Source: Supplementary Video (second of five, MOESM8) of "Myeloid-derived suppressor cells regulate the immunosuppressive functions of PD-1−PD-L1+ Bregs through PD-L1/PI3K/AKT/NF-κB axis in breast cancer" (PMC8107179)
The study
The authors coculture MDSCs from the spleens of 4T1 mammary tumour-bearing BALB/c mice with B cells from the spleens of normal mice, and test what PD-1/PD-L1 and PI3K/AKT/NF-κB signalling do in the effect of MDSCs on B cells.

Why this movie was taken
It belongs to a live imaging experiment with five groups, which include MDSCs transfected with PD-1 siRNA, B cells transfected with PD-L1 siRNA, and controls. Which group this file shows is not stated and is unsure. B cells are labelled with CFSE (green); MDSCs are described without a fluorescent label. The cells are stimulated with LPS and anti-CD40 in a glass-bottom dish. Single panel; green appears overlaid on a transmitted-light image. Contacts were counted at ×20 magnification. The paper says recording lasted 24 h; the frame interval is not given, no clock or scale bar is visible in the frames supplied, and whether the 59 frames span all 24 h is unsure.

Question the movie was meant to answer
Do MDSCs and B cells contact each other in this coculture, how often, and does this differ between the groups?

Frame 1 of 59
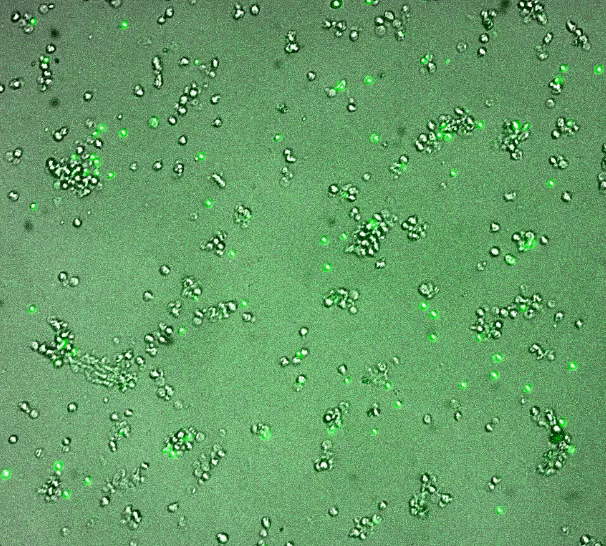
This is a suspension coculture of splenic immune cells settled on glass: CFSE-loaded B cells from normal mice, and unlabelled cells that are presumably mostly MDSCs, the immature myeloid cells that expand in the spleens of 4T1 tumour-bearing mice. From other work, LPS signals through TLR4 and anti-CD40 stands in for T-cell help. Mouse B cells given anti-CD40 with IL-4 spread, move and form dense aggregates, whereas LPS alone leaves them round and only loosely clustered (PMC5410582), so how sticky this mixture makes them is uncertain. LPS can also activate myeloid cells. MDSCs can restrain B cells through secreted factors as well as by contact (PMC5983618), but PD-1 on an MDSC can engage PD-L1 on a B cell only where their membranes touch. The experiment therefore asks how often they meet, and whether silencing either partner changes that; which group this is remains unknown.

The population is already partly aggregated. Unlabelled cells form pairs, chains and compact clumps of a dozen or more, so much of the adhesion is probably among MDSCs themselves, formed during mixing or settling. The fewer CFSE-positive B cells are small and mostly rounded; many sit alone, while others lie against or within clumps, as in the elongated aggregate in the close-up. These are candidate contacts: one frame cannot separate stable adhesion from chance settling, and a poorly loaded B cell would pass as an MDSC.

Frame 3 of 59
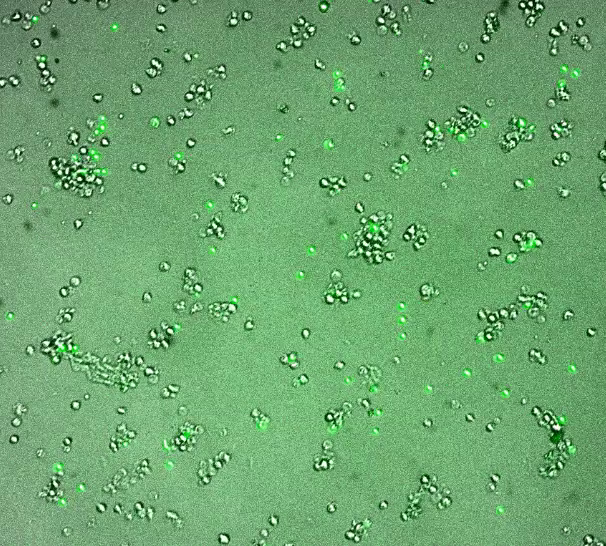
The coculture is actively remodelling, with contacts forming and breaking. Unlabelled cells, presumably MDSCs, draw loose chains into tighter groups, while the long aggregate in the close-up separates into two clumps that each keep B cells. Such rearrangement suggests cells pulling on and sliding past one another through dynamic adhesions, probably integrin- and actin-based, rather than an inert sediment.

Many solitary B cells shift the same way by similar distances; three near the centre move almost as a set. That points to fluid drift of weakly attached cells more than to chemotaxis. A few B cells stay put, so they are probably better anchored, and some unlabelled cells move in other directions, consistent with crawling.

Drift alone could therefore deliver partners: one B cell ends beside an unlabelled pair, and another reaches a small unlabelled group. Elsewhere an unlabelled cell parts from an irregular B cell, which another B cell has joined. Meeting is thus not yet stable binding, and PD-1/PD-L1 engagement remains untested here.

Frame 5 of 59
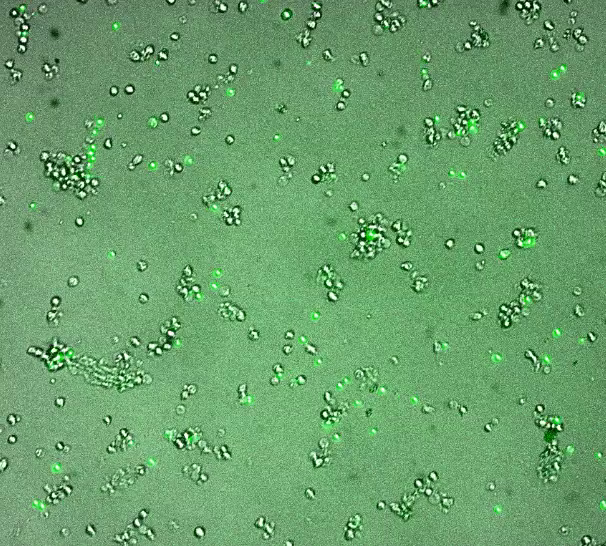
The coculture now shows both a contact that survives movement and contacts that fail. A B cell and an unlabelled partner, presumably an MDSC, leave the edge of a loose group and travel side by side through successive frames, suggesting they hold each other, although shared drift could keep them close.

The rest of that group bends from a chain into an arc, then packs into a rounded clump against a neighbouring B-cell-containing aggregate. Dynamic adhesion with active cell pulling probably drives this compaction. Another small unlabelled group closes on the large central clump.

Many solitary B cells keep shifting in one direction, farther in the second step than the first, while a few barely move. This strengthens the case for fluid drift past anchored cells. One B cell apparently drifts away from an unlabelled neighbour to sit beside an anchored B cell. B cells along one side of the large upper clump remain there, making them better candidates for lasting adhesion, whose molecular basis is unresolved.

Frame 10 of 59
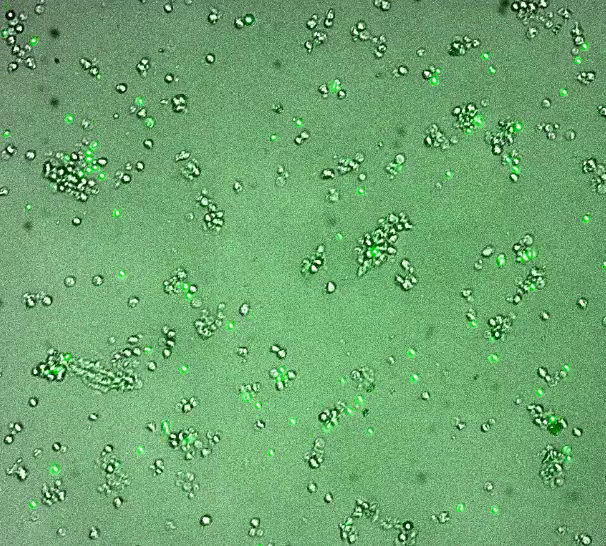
The coculture is sorting contacts by how well they resist drift. The small unlabelled group beside the central clump first links to it by a short chain, then is pulled in, and the merged clump keeps its bright B-cell core. This stepwise joining fits adhesion followed by contractile, actin-driven compaction, though the force itself is not seen.

Toward the upper right, a mixed group loosens, and a small part carrying a B cell reaches the underside of a larger clump, where a drifting B cell arrives alongside. Contact is thus being delivered largely by passive transport. By contrast, two B cells that had been touching separate: one stays put while the other drifts on, so that pairing was transient.

Adhesion is not uniformly strong: the lower unlabelled chain stretches out, then breaks into smaller groups. B cells at the upper-left clump still hold their side, which strengthens the case for lasting adhesion, but nothing here shows whether PD-1/PD-L1 contributes.

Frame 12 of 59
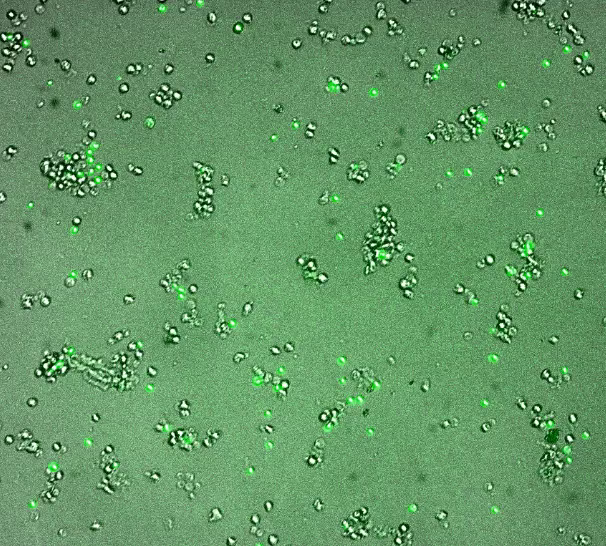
Contact is now being made both by drift and against it. One irregular B cell moves about a cell width opposite to the current that carries solitary B cells and reaches the side of a neighbouring clump. That favours active crawling, or traction from an attached cell, over passive delivery. Meanwhile, the two mixed clumps beside it close their gap and link, with B cells in both, so clump fusion brings more B cells and presumed MDSCs together. Higher up, an unlabelled clump spreads to touch one whose B cells keep their place along one edge.

The B cell that drifted in beneath the larger clump was only passing: it leaves at about the speed of free B cells, and the small mixed group there also separates from the clump. Physical proximity clearly overestimates binding.

The central aggregate swings its unlabelled arm upright while its B-cell core stays embedded, consistent with cohesive cells rearranging. Whether PD-1/PD-L1 helps hold any of these contacts remains untested.

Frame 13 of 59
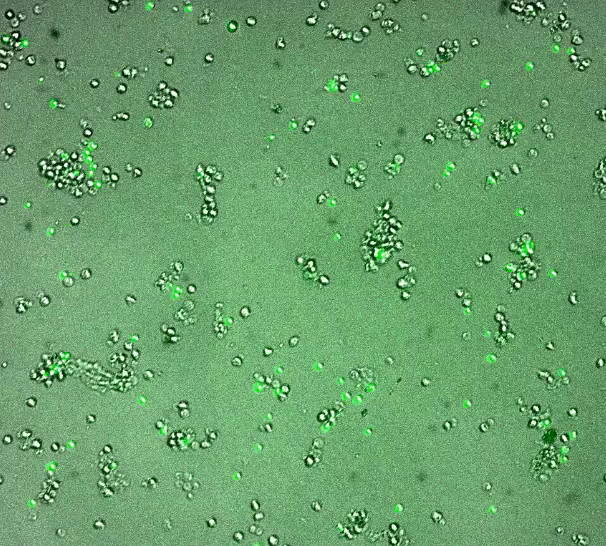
Drift now brings B cells to each other as well as to presumed MDSCs. Below the upper clumps, a mobile solitary B cell travels about as far as other drifting cells and stops beside a B cell that barely moved, so the anchored cell may have caught it. In other work, B cells given anti-CD40 with IL-4 build dense aggregates, while LPS alone gives only loose ones (PMC5410582). Stimulated B cells can therefore stick to each other, but one frame of contact cannot show that here. Such pairing could compete with MDSC contact.

Above them, a strung-out mixed group draws its two B cells against unlabelled neighbours, consistent with adhesion and cell pulling. On the far left, one B cell drifts away from an unlabelled cell that stays put, while another only shifts around its partner's edge and remains beside it, suggesting stronger attachment.

The irregular B cell that moved against the drift stays at its clump's side, strengthening the case for real adhesion, though PD-1/PD-L1 involvement remains unknown.

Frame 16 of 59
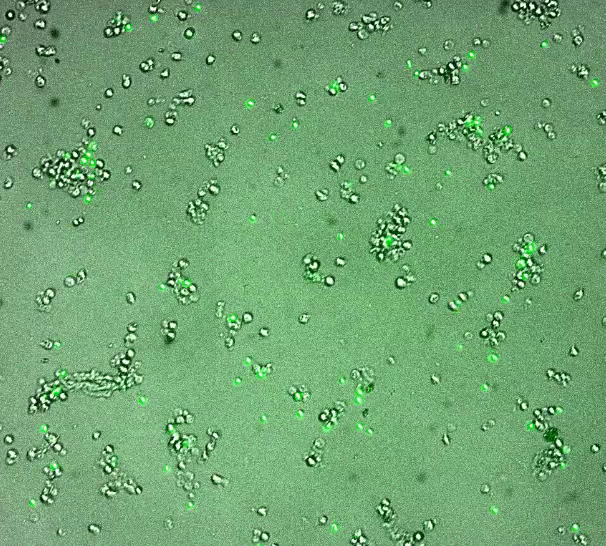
Contact is being sorted by what holds against an uneven drift: solitary B cells near the centre-right shift several cell widths over the first two steps, then barely a cell width in the last. The B-cell pair that had just formed separates at once, so the possible capture in the last note did not last: the anchored partner stays put while the other leaves. That mobile cell probably becomes the B cell that next appears beside a small mixed group downstream and stays there while free B cells still move, suggesting adhesion.

Larger aggregates keep consolidating. The two linked mixed clumps to the right pack into one column, and the irregular B cell moves from the edge into it, consistent with sustained, actin-driven cell pulling. Above, a compact clump loosens and stretches until it bridges to its B-cell-bearing neighbour. At the upper-left clump, some B cells become more enclosed by presumed MDSCs, extending possible contact, but PD-1/PD-L1 involvement remains untested.

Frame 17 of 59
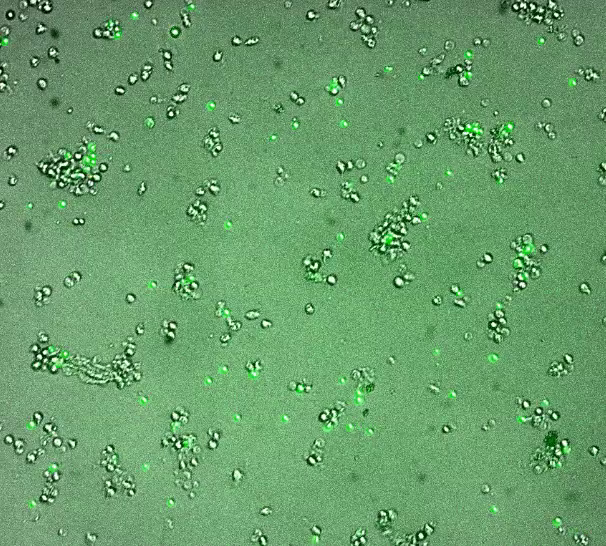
The long aggregate is behaving as a cohesive, deformable tissue-like cord. Its B-cell-bearing end swings upward and rounds up, the unlabelled strands in the middle sag, and the opposite end packs its side chain inward. Cell-cell adhesion plus actomyosin pulling could drive this, and drift may help bend it; what the parallel strands are made of, stretched cells or extracellular material, cannot be told here. A nearby pair, one B cell and a presumed MDSC, seems to have been taken into the swinging end, which now shows three B cells where two were evident.

Drift continues to test contacts. The B cell below the upper-left clump leaves at the speed of free B cells, while those along its flank hold. Another B cell reaches the central clump as the clump's unlabelled arm extends towards it, so both partners may have closed that gap. A small group near the close-up's edge keeps its B cell while two neighbours drift off.

The bridge between the two upper-right mixed clumps largely reopens, with B cells retained in both, so that fusion was provisional.

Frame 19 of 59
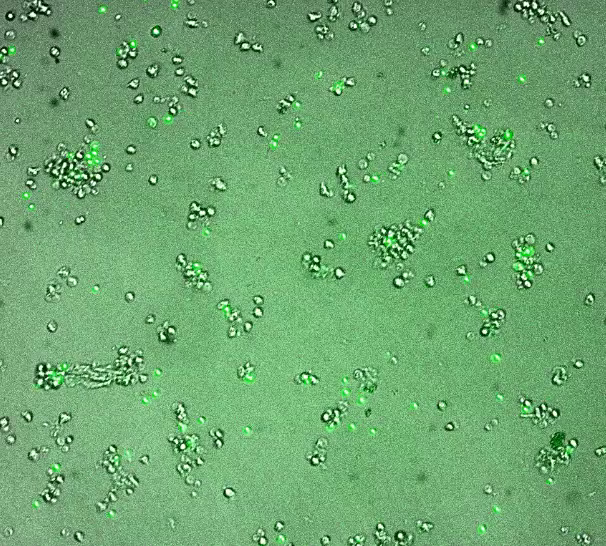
The long cord is pulling itself taut: its sagging middle straightens, the B-cell-bearing end packs into a compact block, and the far end gathers in its side chain. Actomyosin contraction through cell-cell adhesions would produce this, though changing flow could contribute. The B cells keep their place at the junction between block and cord.

The two upper-right mixed clumps, which had largely separated, now rejoin through an arc of unlabelled cells, so these clumps link repeatedly rather than failing to fuse. The central clump rounds up as its arm shortens, and its newly arrived B cell holds on, now flanked outside by another presumed MDSC.

Drift keeps delivering partners. Several solitary B cells come to lie beside small unlabelled groups, and two stop next to B cells that had stayed anchored. Some slow as they arrive, which hints at capture, but at least one unattached B cell slows too, so local flow remains an alternative.

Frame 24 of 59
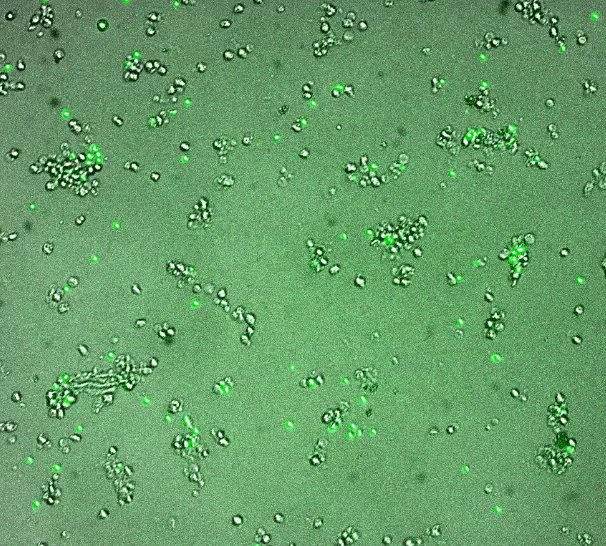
Clump-level adhesion is outlasting many single-cell encounters. The two upper-right mixed clumps, earlier linked only by an arc, shorten into one bar and stay joined through the last frames, with B cells spread along it. This is more consistent with sustained, actin-driven pulling than with a chance touch.

A B cell reaches the cord's far end, stalls there for about three frames, then slides around the rim and along the upper side at roughly two cell widths per frame, ending close against the cord's upper edge. Sliding without escaping suggests weak adhesion that keeps re-forming, although local flow around the cord could guide it. Nearby, one of two adjacent B cells drifts away while the other stays anchored. Another B cell leaves its small mixed group just as unlabelled cells there join the neighbouring clump as a chain, so group rearrangement can also shed B cells.

At the central clump, the newly arrived B cell gives up its place beside the arm and slides along the upper edge to the opposite flank, so it stays in contact with the clump without holding one partner. B cells at the upper-left clump still hold.

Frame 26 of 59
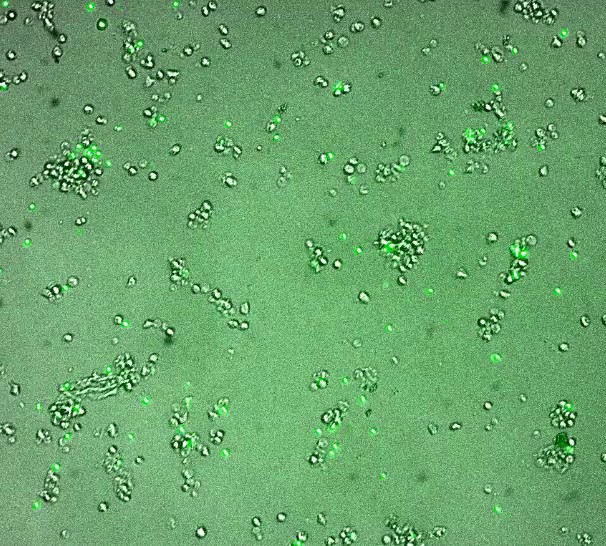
The large clumps keep consolidating while shedding weakly held B cells. The small unlabelled group beneath the central clump closes in, then is absorbed. The merged mass rounds up, its B-cell core still embedded, consistent with adhesion plus actomyosin pulling. The B cell on its flank, the earlier newcomer, now comes free and moves off with the drift, so its stay was lengthy but not lasting. By contrast, the B cell that slid around the cord settles on the cord's upper edge and stops, a candidate capture after a long slide.

A B cell near the central clump passes from one side of an unlabelled cell to the other, then leaves, so that contact was only a pass. Another skirts the unlabelled chain, then ends beside a different cell.

The upper-right bar bends into a U: its two B-cell-bearing ends separate along the upper side but stay joined through unlabelled cells, so its cohesion may rest mainly on presumed MDSCs. At the upper-left clump, the compact B-cell patch spreads among unlabelled neighbours while a drifting B cell reaches its flank. More B cells could thus touch MDSCs, though PD-1/PD-L1 engagement remains untested.

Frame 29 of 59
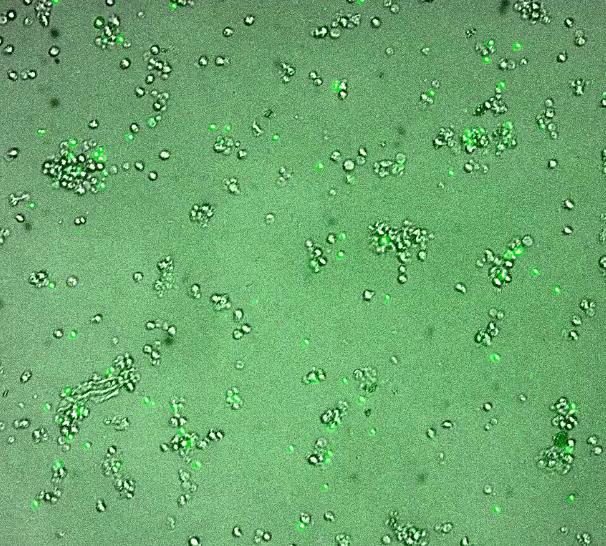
The large aggregates are now loosening as readily as they had packed, so compaction was reversible. The central clump, rounded in the last note, opens into two joined lobes while its B-cell core stays in one; the unlabelled bridge of the upper-right U thins until its two B-cell-bearing ends are nearly apart. Changing adhesion and cell pulling probably drive both, with flow adding strain.

The upper-left clump instead rounds up, shedding a small unlabelled group into the drift. An arriving B cell apparently joins its flank patch, which then spreads along the edge, suggesting that B cells slide while remaining attached. Another B cell passes above the clump uncaptured.

Elsewhere, a B cell slides around one presumed MDSC, then parts from it. Another pair drifts downstream together, its gap widening at the end. Near the cord, a small mixed group touches a neighbour's arm, then moves off against the drift and rounds up, suggesting active motility. PD-1/PD-L1 involvement remains untested.

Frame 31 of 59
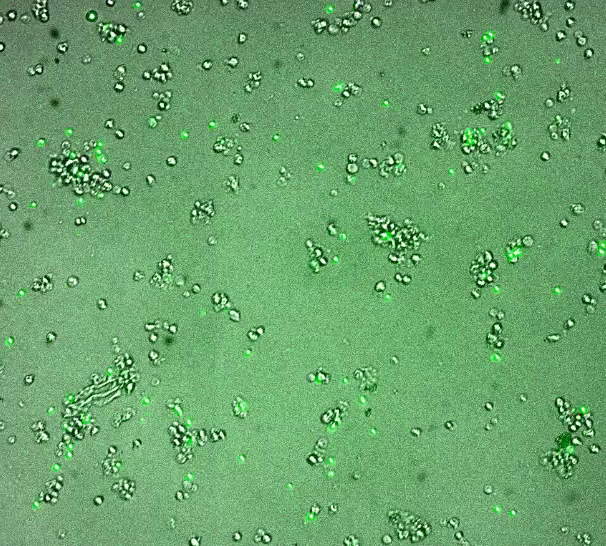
The coculture keeps undoing contacts between whole clumps, and B cells and presumed MDSCs can be parted unevenly. The right-hand mixed column, which had packed earlier, splits in two: most of its B cells leave with one or two unlabelled cells, while the mostly unlabelled remainder rounds up. Cell pulling that overcomes a weak junction would explain this, with flow possibly adding strain. At the upper-left clump, the B-cell flank patch strings out along the margin as unlabelled cells shift away, so its once-enclosed contacts look more tenuous.

Below the cord, an unlabelled group withdraws into a neighbouring clump and leaves its B cell behind, nearly stationary; the B cell was therefore probably held to the glass. Another B cell drifts in and stays by the cord's tail, a candidate capture.

Two other B cells pass around an unlabelled cell or clump and continue downstream. The central clump closes its lobes around its retained B-cell core, so its loosening was temporary.

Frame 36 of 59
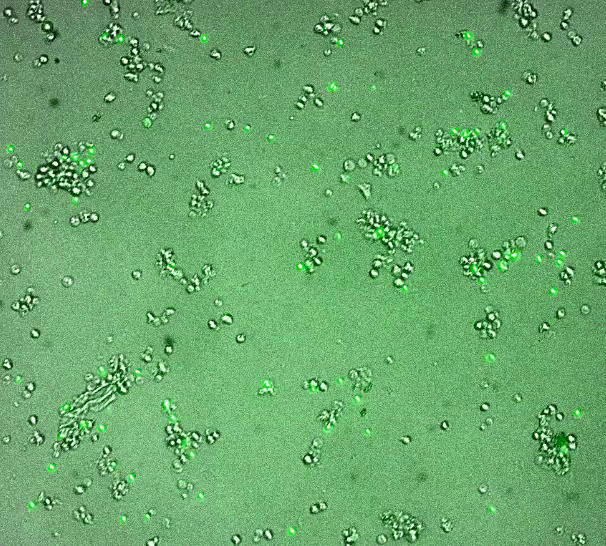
The coculture is re-forming contacts that had failed, so separation, like compaction, is reversible. The two halves of the right-hand column close up again with unlabelled cells between them, and B cells now also lie against the mostly unlabelled half; upstream, a B-cell-bearing group from the field's edge loosens as it nears them. The U's left unlabelled clump joins its B-cell-rich neighbour. At lower right, two lobes collapse into one mass, leaving a B cell outside, consistent with actomyosin pulling among presumed MDSCs that does not recruit every nearby B cell.

At the upper-left clump, the strung-out B-cell patch gathers back among unlabelled cells, so its contacts proved more durable than they looked. The central clump elongates but keeps its B-cell core. Left of it, a B cell reaches a small group and ends on its far side, still attached.

The mixed group near the cord keeps moving against the drift, fastest at the end, strengthening the case for active motility. Many solitary B cells share only a tiny shift, likely of the field itself, so they are anchored. PD-1/PD-L1 remains untested.

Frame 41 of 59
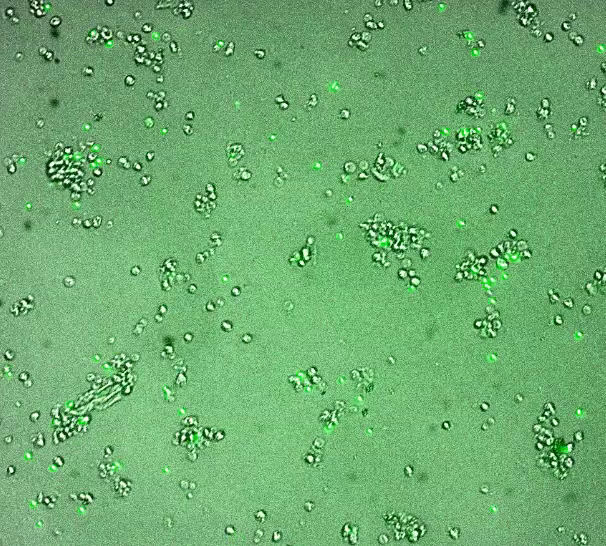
Drift is now concentrating B cells at a clump, and presumed MDSCs are partly left out of it. The B-cell-bearing group upstream of the right-hand clumps comes apart. Its B cells travel on, leaving unlabelled companions near where they were, until the leaders stall beneath the clumps and followers queue behind them in a string reaching towards the unlabelled clump below. A solitary B cell passing above moves roughly twice as fast without being caught, so weak adhesion probably slows the queue, though uneven flow could too. B-cell homotypic adhesion may be competing with MDSC contact.

A small mixed group, probably the one seen near the cord, moves against the drift and merges with a B-cell-bearing neighbour, so active motility makes contacts as well. The central clump pulls in part of its lower satellites around its retained B-cell core, and a loose chain to its left balls up around a B cell, consistent with actomyosin pulling. PD-1/PD-L1 remains untested.

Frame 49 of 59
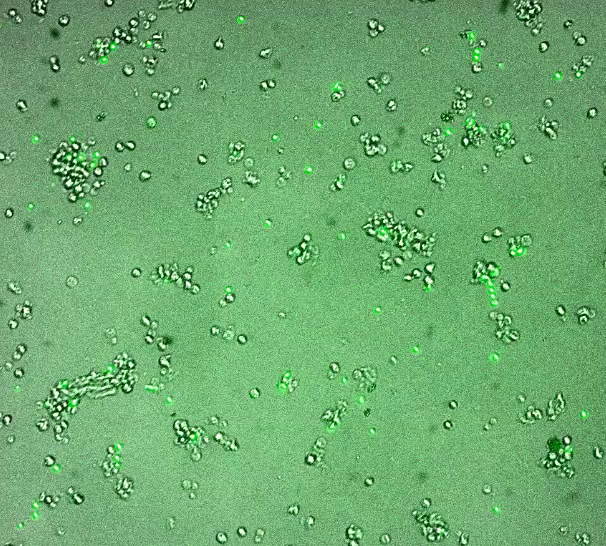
The B-cell queue proves more durable than the clump holding it. About five B cells draw into a single file beneath the right-hand clumps and stay there, while the two clumps separate above them and the queue's host loses unlabelled cells. The smaller fragment keeps B cells against a few presumed MDSCs. Persistence through this breakup argues for attachment to the host, each other or the glass, although flow could keep the string aligned; an unseen strand is another guess. Left of centre, a drifting B cell likewise stalls in line with one anchored farther down, then creeps towards it across the drift.

Another B cell slows along the central clump's upper edge, then speeds off, so contact again only brakes it. The central clump loosens a small unlabelled group, then takes it back while its B-cell core holds. Near the cord, the two mixed groups that had merged part again, so that fusion was brief. At lower right, the clump sheds its unlabelled upper arm.

The upper-left clump rounds up with its flank B cells now more enclosed by presumed MDSCs, and the cord shortens and bends, both consistent with actomyosin pulling. PD-1/PD-L1 remains untested.

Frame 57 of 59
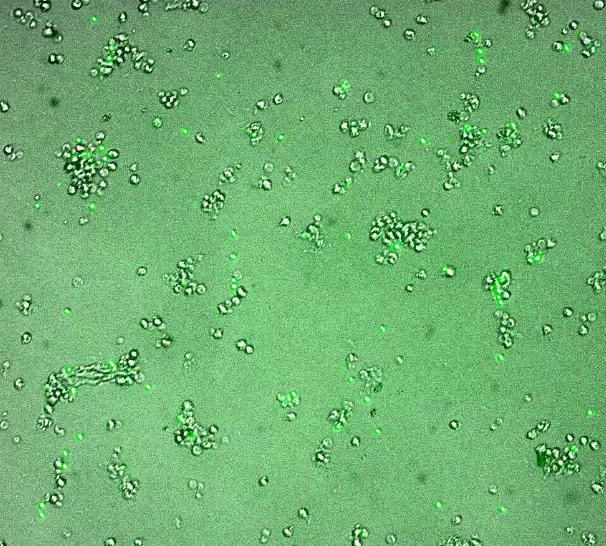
The coculture is rearranging contacts inside clumps as well as between them. The central clump rounds up and spreads again while its bright B-cell core, long embedded, shifts to the lower margin. The B cells stay attached, so presumed MDSCs probably slide around them through dynamic adhesions; being carried by neighbours and crawling look alike here.

Nearby, a B cell keeps an unlabelled partner as the loose trio below the clump breaks up and the pair moves away against the drift, a better candidate for firm binding than most. The single-file B-cell queue shortens and packs alongside unlabelled cells of its host, so B-cell clustering need not exclude MDSC contact.

Left of centre, more drifting B cells stop one after another, until about four stand in a nearly straight file across the drift, creeping along it towards an anchored B cell where unlabelled cells gather. Most touch no visible partner, so something unseen, perhaps a strand stretched across the flow, may be holding them. At upper right, the B-cell-rich clump gains an unlabelled arm that later loosens, while a long-held B cell on its flank finally leaves in the drift direction. Long contact is thus still reversible, and PD-1/PD-L1 remains untested.

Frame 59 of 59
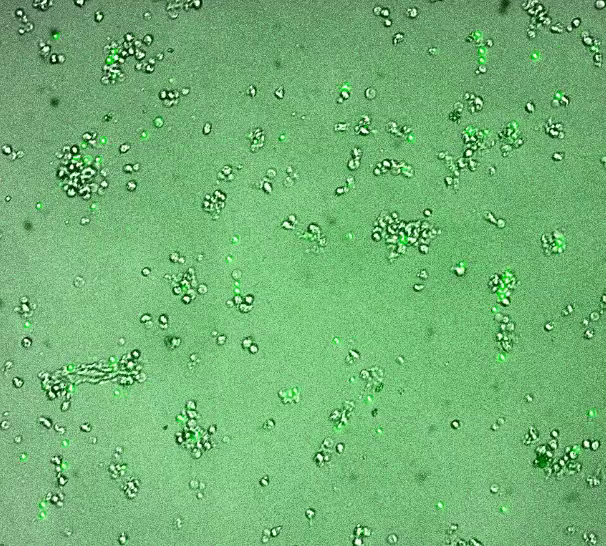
The coculture ends still exchanging partners, with active cell movement and drift both shaping contact. The B cell and unlabelled partner that had left the central clump stay together while moving against the drift. The B cell shifts around its partner, so a crawling MDSC probably tows it, the best case here for firm binding.

Nearby, two lone unlabelled cells converge and one stretches towards the other. A mixed group at right withdraws its arm and packs around its B cell, consistent with actomyosin contraction. The central clump gathers its lower satellites around its B-cell core, and the queue's host rounds up around most of its B cells.

A drifting B cell stops at a small unlabelled group while another nearby keeps moving after leaving its unlabelled neighbours, so the first is a candidate capture. Contact is thus frequent but varied in durability. Without knowing the group or seeing a comparison, this movie cannot assign any of it to PD-1/PD-L1.

